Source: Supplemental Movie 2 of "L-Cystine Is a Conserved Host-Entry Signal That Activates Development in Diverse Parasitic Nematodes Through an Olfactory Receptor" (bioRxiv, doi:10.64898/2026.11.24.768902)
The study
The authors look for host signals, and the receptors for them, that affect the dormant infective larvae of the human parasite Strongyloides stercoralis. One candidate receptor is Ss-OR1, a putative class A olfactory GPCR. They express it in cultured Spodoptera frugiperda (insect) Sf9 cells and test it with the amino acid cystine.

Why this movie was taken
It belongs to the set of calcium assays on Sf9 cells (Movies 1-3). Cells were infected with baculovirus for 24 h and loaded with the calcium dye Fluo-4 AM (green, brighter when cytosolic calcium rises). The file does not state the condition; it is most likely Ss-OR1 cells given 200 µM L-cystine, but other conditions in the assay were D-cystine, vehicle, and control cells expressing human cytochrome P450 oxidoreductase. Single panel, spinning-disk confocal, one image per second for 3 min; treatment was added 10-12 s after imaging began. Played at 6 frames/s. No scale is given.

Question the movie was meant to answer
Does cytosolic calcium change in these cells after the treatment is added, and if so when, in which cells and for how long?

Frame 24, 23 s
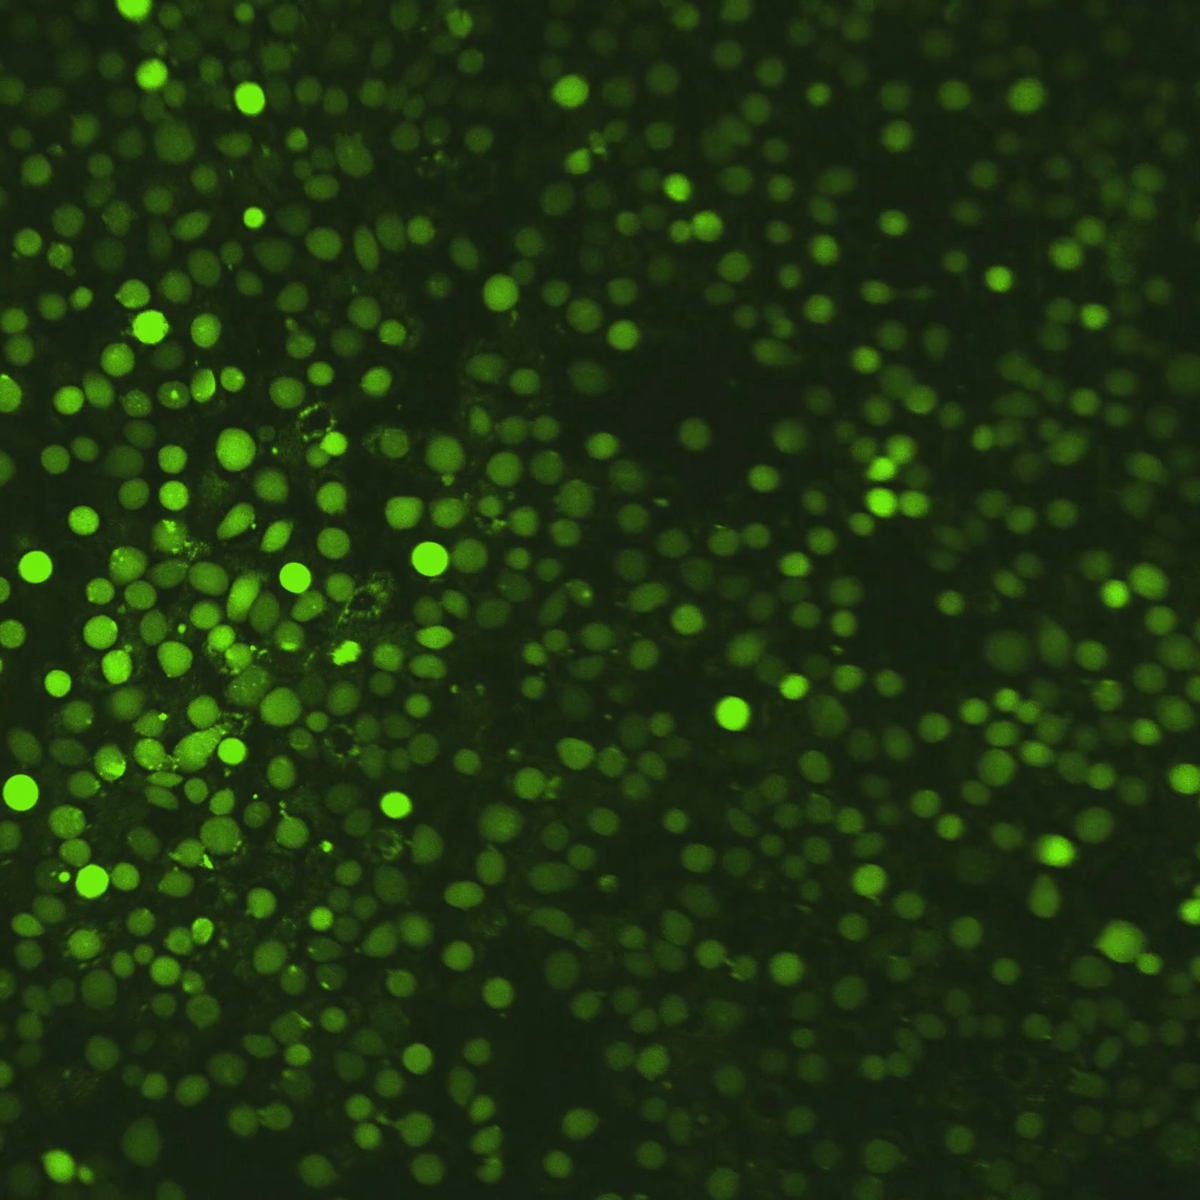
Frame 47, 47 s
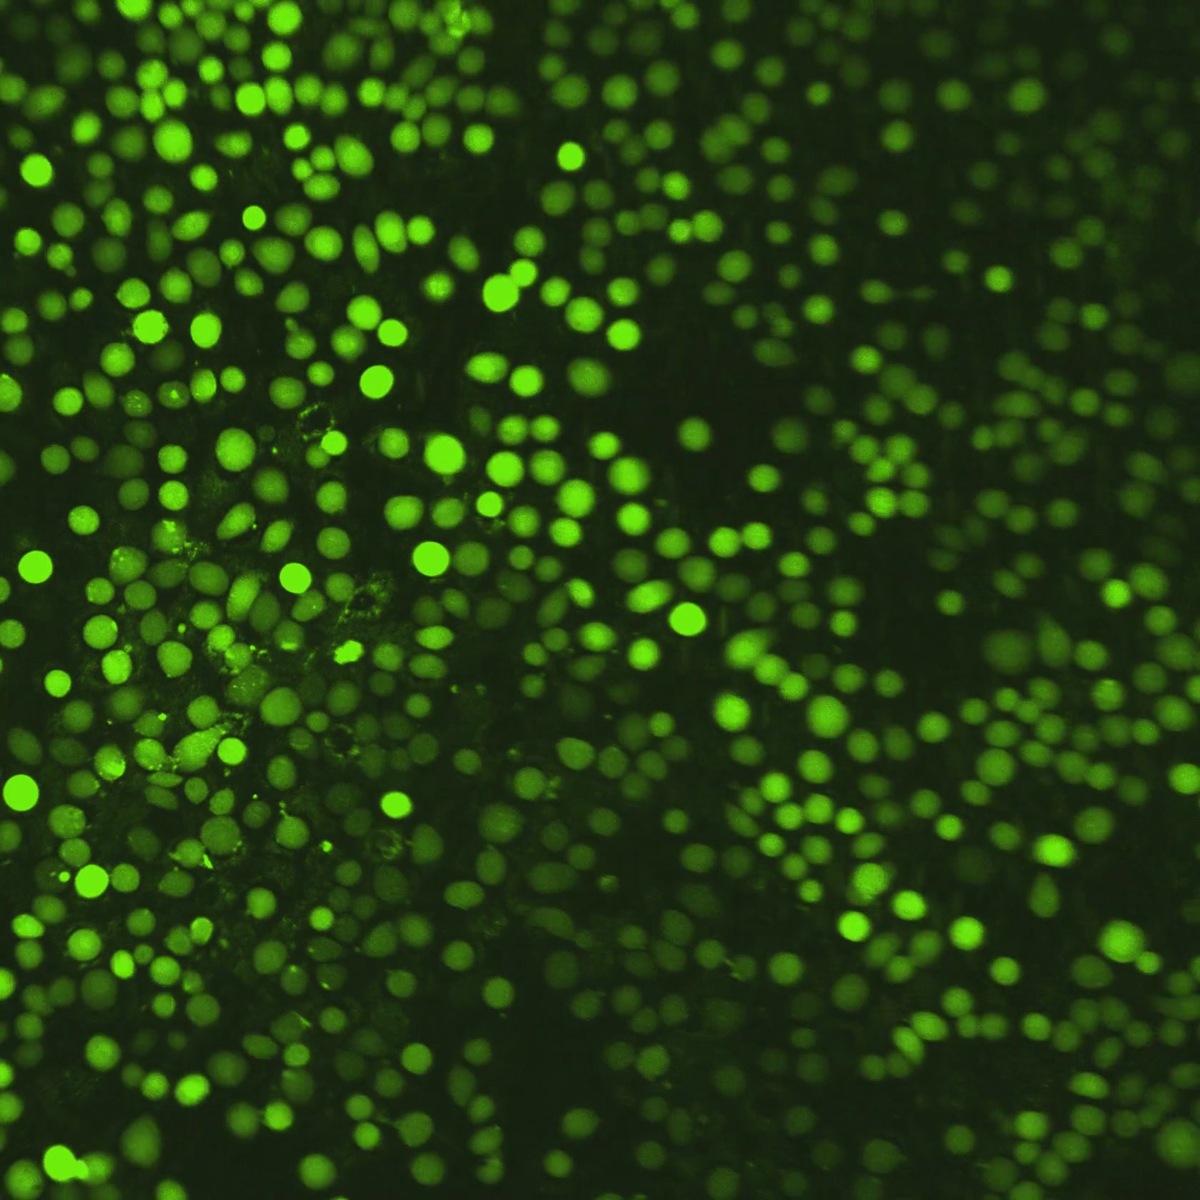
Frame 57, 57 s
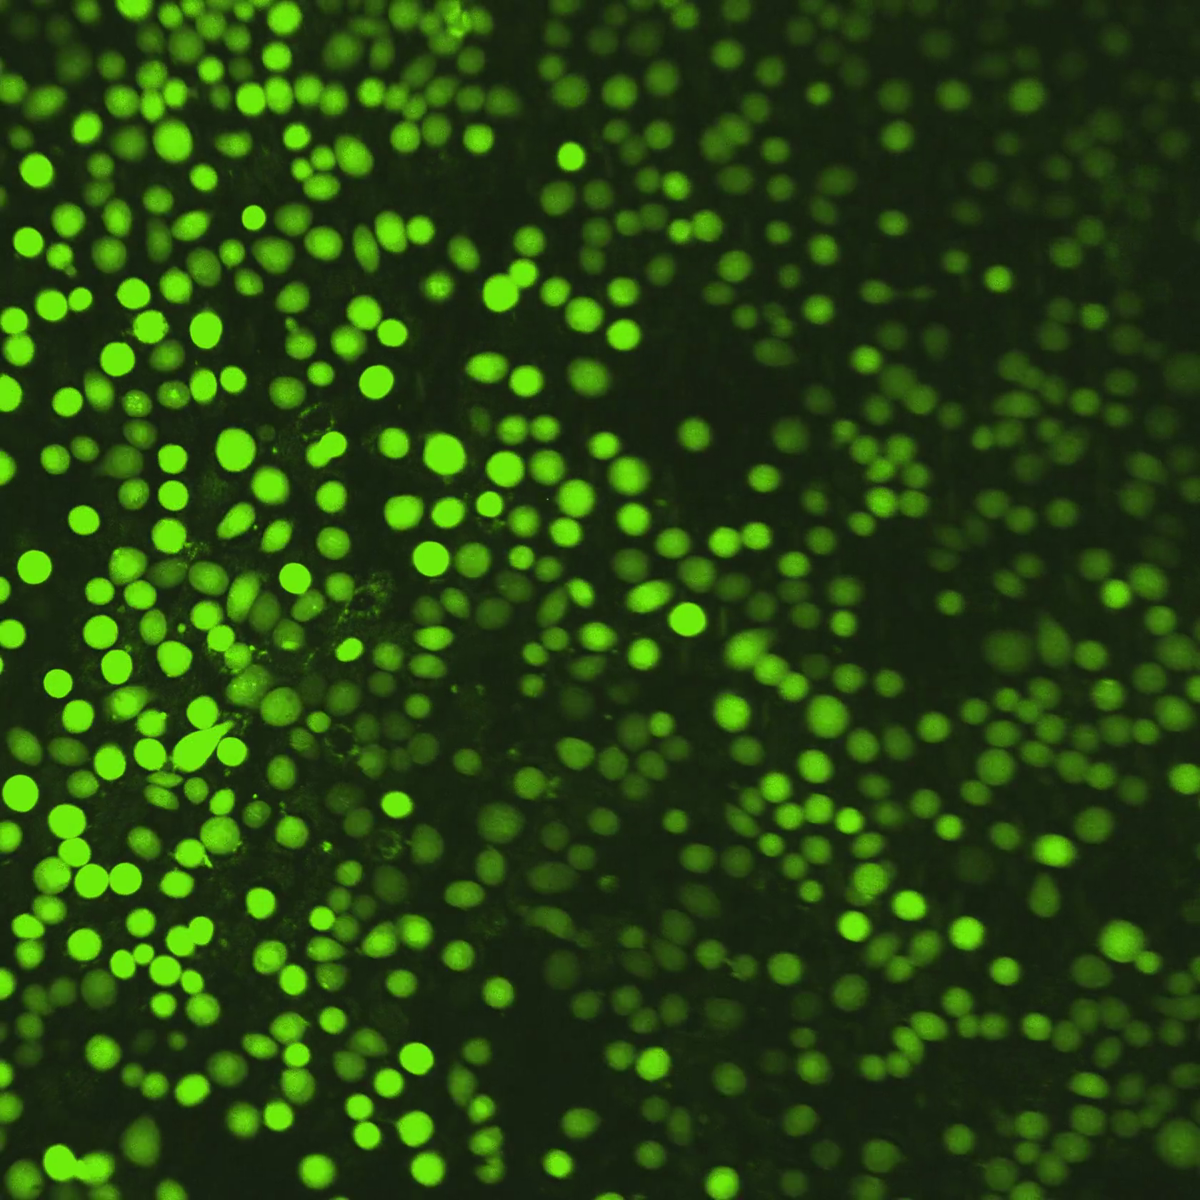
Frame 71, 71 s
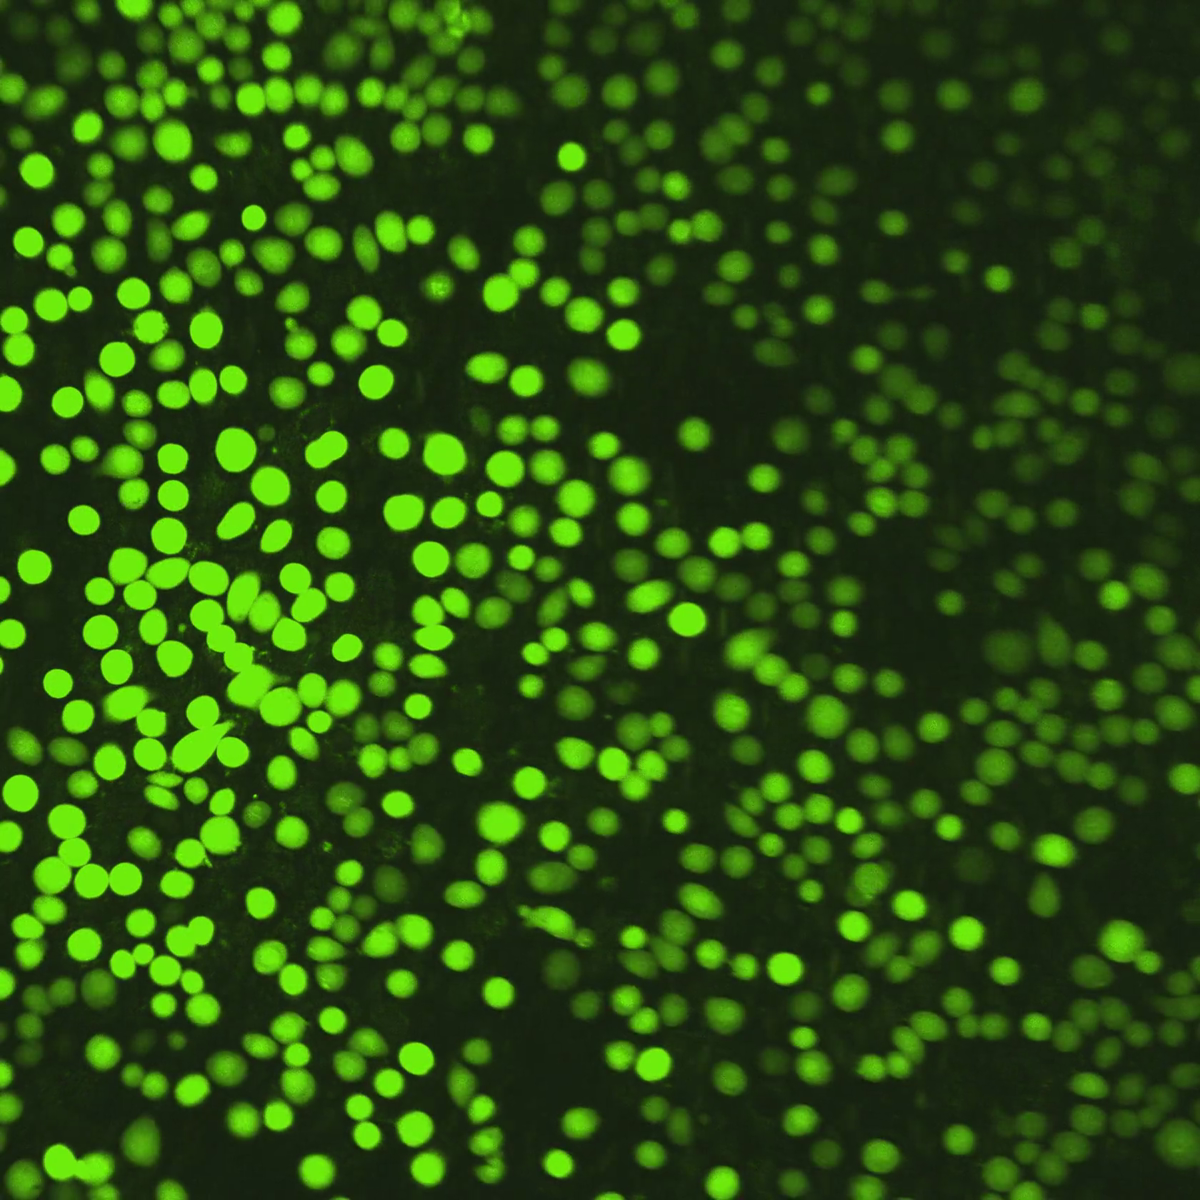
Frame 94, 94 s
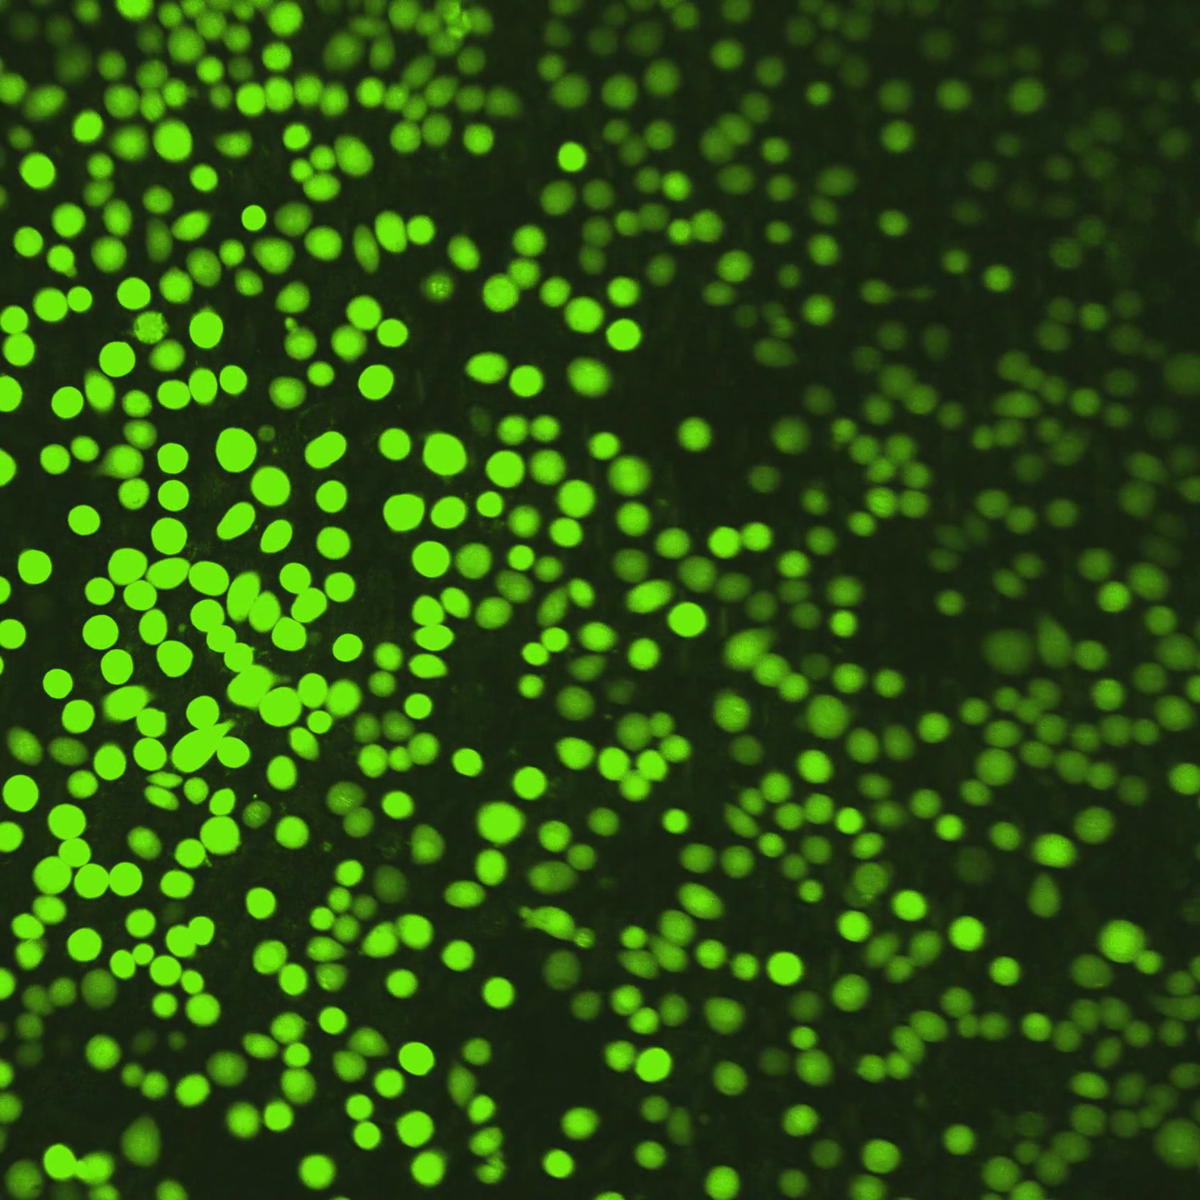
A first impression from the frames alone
Dead-looking material loses its dye signal just behind the calcium front. Seen: ring-shaped and speckled bodies are stable from 0 s to about 57 s, then fade in place by about 62-71 s, soon after nearby cells flare (median lag about 6 s, per the notes). Material that cannot signal is changed by the same arriving front. Inference: the solution itself alters dye or membranes by pH shift, quenching, calcium chelation, solvent, dilution or shear. Established: cystine dissolves poorly at neutral pH and stocks are often made in acid or base, and Fluo-4 is pH sensitive. A poorly buffered stock could therefore fade exposed dye and also raise calcium without Ss-OR1. The companion recordings reportedly keep their debris signal, so simple bleaching is unlikely.

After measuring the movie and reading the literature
Cell debris goes dark where calcium rises
In the two recordings where many insect cells light up with calcium after a test solution is added, the fluorescent debris between them goes dark in roughly the same place and order, while in two recordings without a general response it stays bright, which suggests that the bath around the cells changed as well as the cells.

What cannot be tested comes first: the movies carry no condition labels, no tracer and no pH reading, so the cause of the fading is inferred.

Fluo-4 in a living cell reports cytosolic calcium. Dye on dead material, or free in the bath, should already see millimolar calcium and is not expected to answer a receptor, so it can act as a reporter of the bath.

In Movie 2 that reporter changes: 107 of 114 specks and rings between cells lose more than half their contrast. Raw light falls from 69 to 43 grey levels in the strict set while neighbours brighten, and distance-matched empty sites change little on average (-0.3 against -4.4). Bodies fade in place, without drift. Timing follows local calcium (rho 0.59; 0.43 after removing left-right position), but neither leads reliably at onset (39 before, 15 ties, 53 after), and half-loss trails half-rise in 88 of 107. The first reader's 6-s lag is not robust, and fading begins by about frame 22 on the right.

Movie 4 repeats it: 113 of 118 bodies fade along a right-to-left front, and 88 of 113 start before their neighbours' calcium. Movies 1 and 3, without a general response, keep their debris (7/124 and 30/568 lost).

Haze between cells adds a second sign. It falls before local calcium in 31 of 32 tiles in Movie 4, in the same order (rho 0.98). In Movie 2 it falls first in 30 of 30 tiles, yet everywhere at once, not in calcium order. In Movie 1 it does not fall in any of 34 tiles; Movie 3 cannot be judged.

The likeliest reading is that arriving solution dims exposed dye and brings what the cells sense. Movie 4 supports it well. Movie 2 needs a further guess, slower mixing near the glass. Washing, dilution, pH and chelation cannot be told apart.

The stronger suspicion, that the solution raises calcium without the receptor, is weakly supported. The paper reports that control cells ignore the same L-cystine, and in Movie 4 only 67% of cells respond although nearly all debris fades. What remains useful is narrower: Movies 2 and 4 differ from Movie 1 in bath signal as well as cell response, so Movie 1 alone does not show that solution reached its cells comparably.

The passages and Figures 1-3 read do not report this. The nearest paper opened, PMC4078004, shows extracellular calcium dye losing signal when the bath is altered. Vehicle-only additions, an inert far-red tracer and bath pH would settle it.

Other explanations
1) Innocent wash-off or dilution travelling with a real agonist (a form of the best explanation): about 0.5. Against: Movie 1 also shows an addition transient yet no haze drop in 34 tiles, so mixing must have differed.
2) Solution chemistry dims exposed dye and may also raise calcium: for, fading only in the 2 responding movies; about 95% of scored Movie 2 cells respond. Against: paper reports no response of control cells to the same 200 uM L-cystine; only 67% respond in Movie 4 although 113/118 debris fade, so bath change and cell response are not equivalent; no acid, base or solvent stated. About 0.15 for raising calcium.
3) Responding cells cause the fading (release, local acidification): for, half-loss follows half-rise in 88/107 in Movie 2. Against: debris leads in 88/113 in Movie 4, haze leads in 61/62 tiles. About 0.13.
4) Bleaching: debris in Movies 1 and 3 declines only to 0.83 and 0.88. About 0.02.
5) Defocus, drift, compression, glare: matched null small, no shift, sharp outlines; Movie 4 drifts up to 0.8 px late. About 0.03.
6) Debris swept off: bodies dim gradually in place. About 0.05.

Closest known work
Nearest opened: PMC4078004: Fluo-8 exported from red cells binds bath calcium and gives unwanted signal; EGTA addition abruptly removes it. Same: extracellular indicator signal that falls when the bath is altered. Different: plate reader, deliberate chelator, no debris, no spatial front. PMC5072694 (opened): Fluo-4 fluorescence depends on pH and ionic strength; in solution only. Abstract only: PMC6411159 (deliberate quench of extracellular sodium dye); PMC6260631 (toxin alters calcium and pH in Sf9 cells). Left as new: in this assay debris and haze fade in the two responding movies and not in the other two. This was not found in the searches made, which were limited to titles and abstracts.

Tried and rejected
Drift, defocus, duplicated frames, bleaching; neighbour glare, with a distance-matched null; quenching inside live cells (dip additive); left-right position alone (partial correlations 0.43-0.70). General lysis or dye leak: 0/60 bright Movie 2 cells lost half their signal, 6/66 in Movie 4, too few to explain debris loss. A consistent debris lead over calcium was tested and holds in Movie 4 only. A haze front matching the calcium front holds in Movie 4 but not Movie 2. Searches on cystine stocks and debris artefacts found nothing direct.

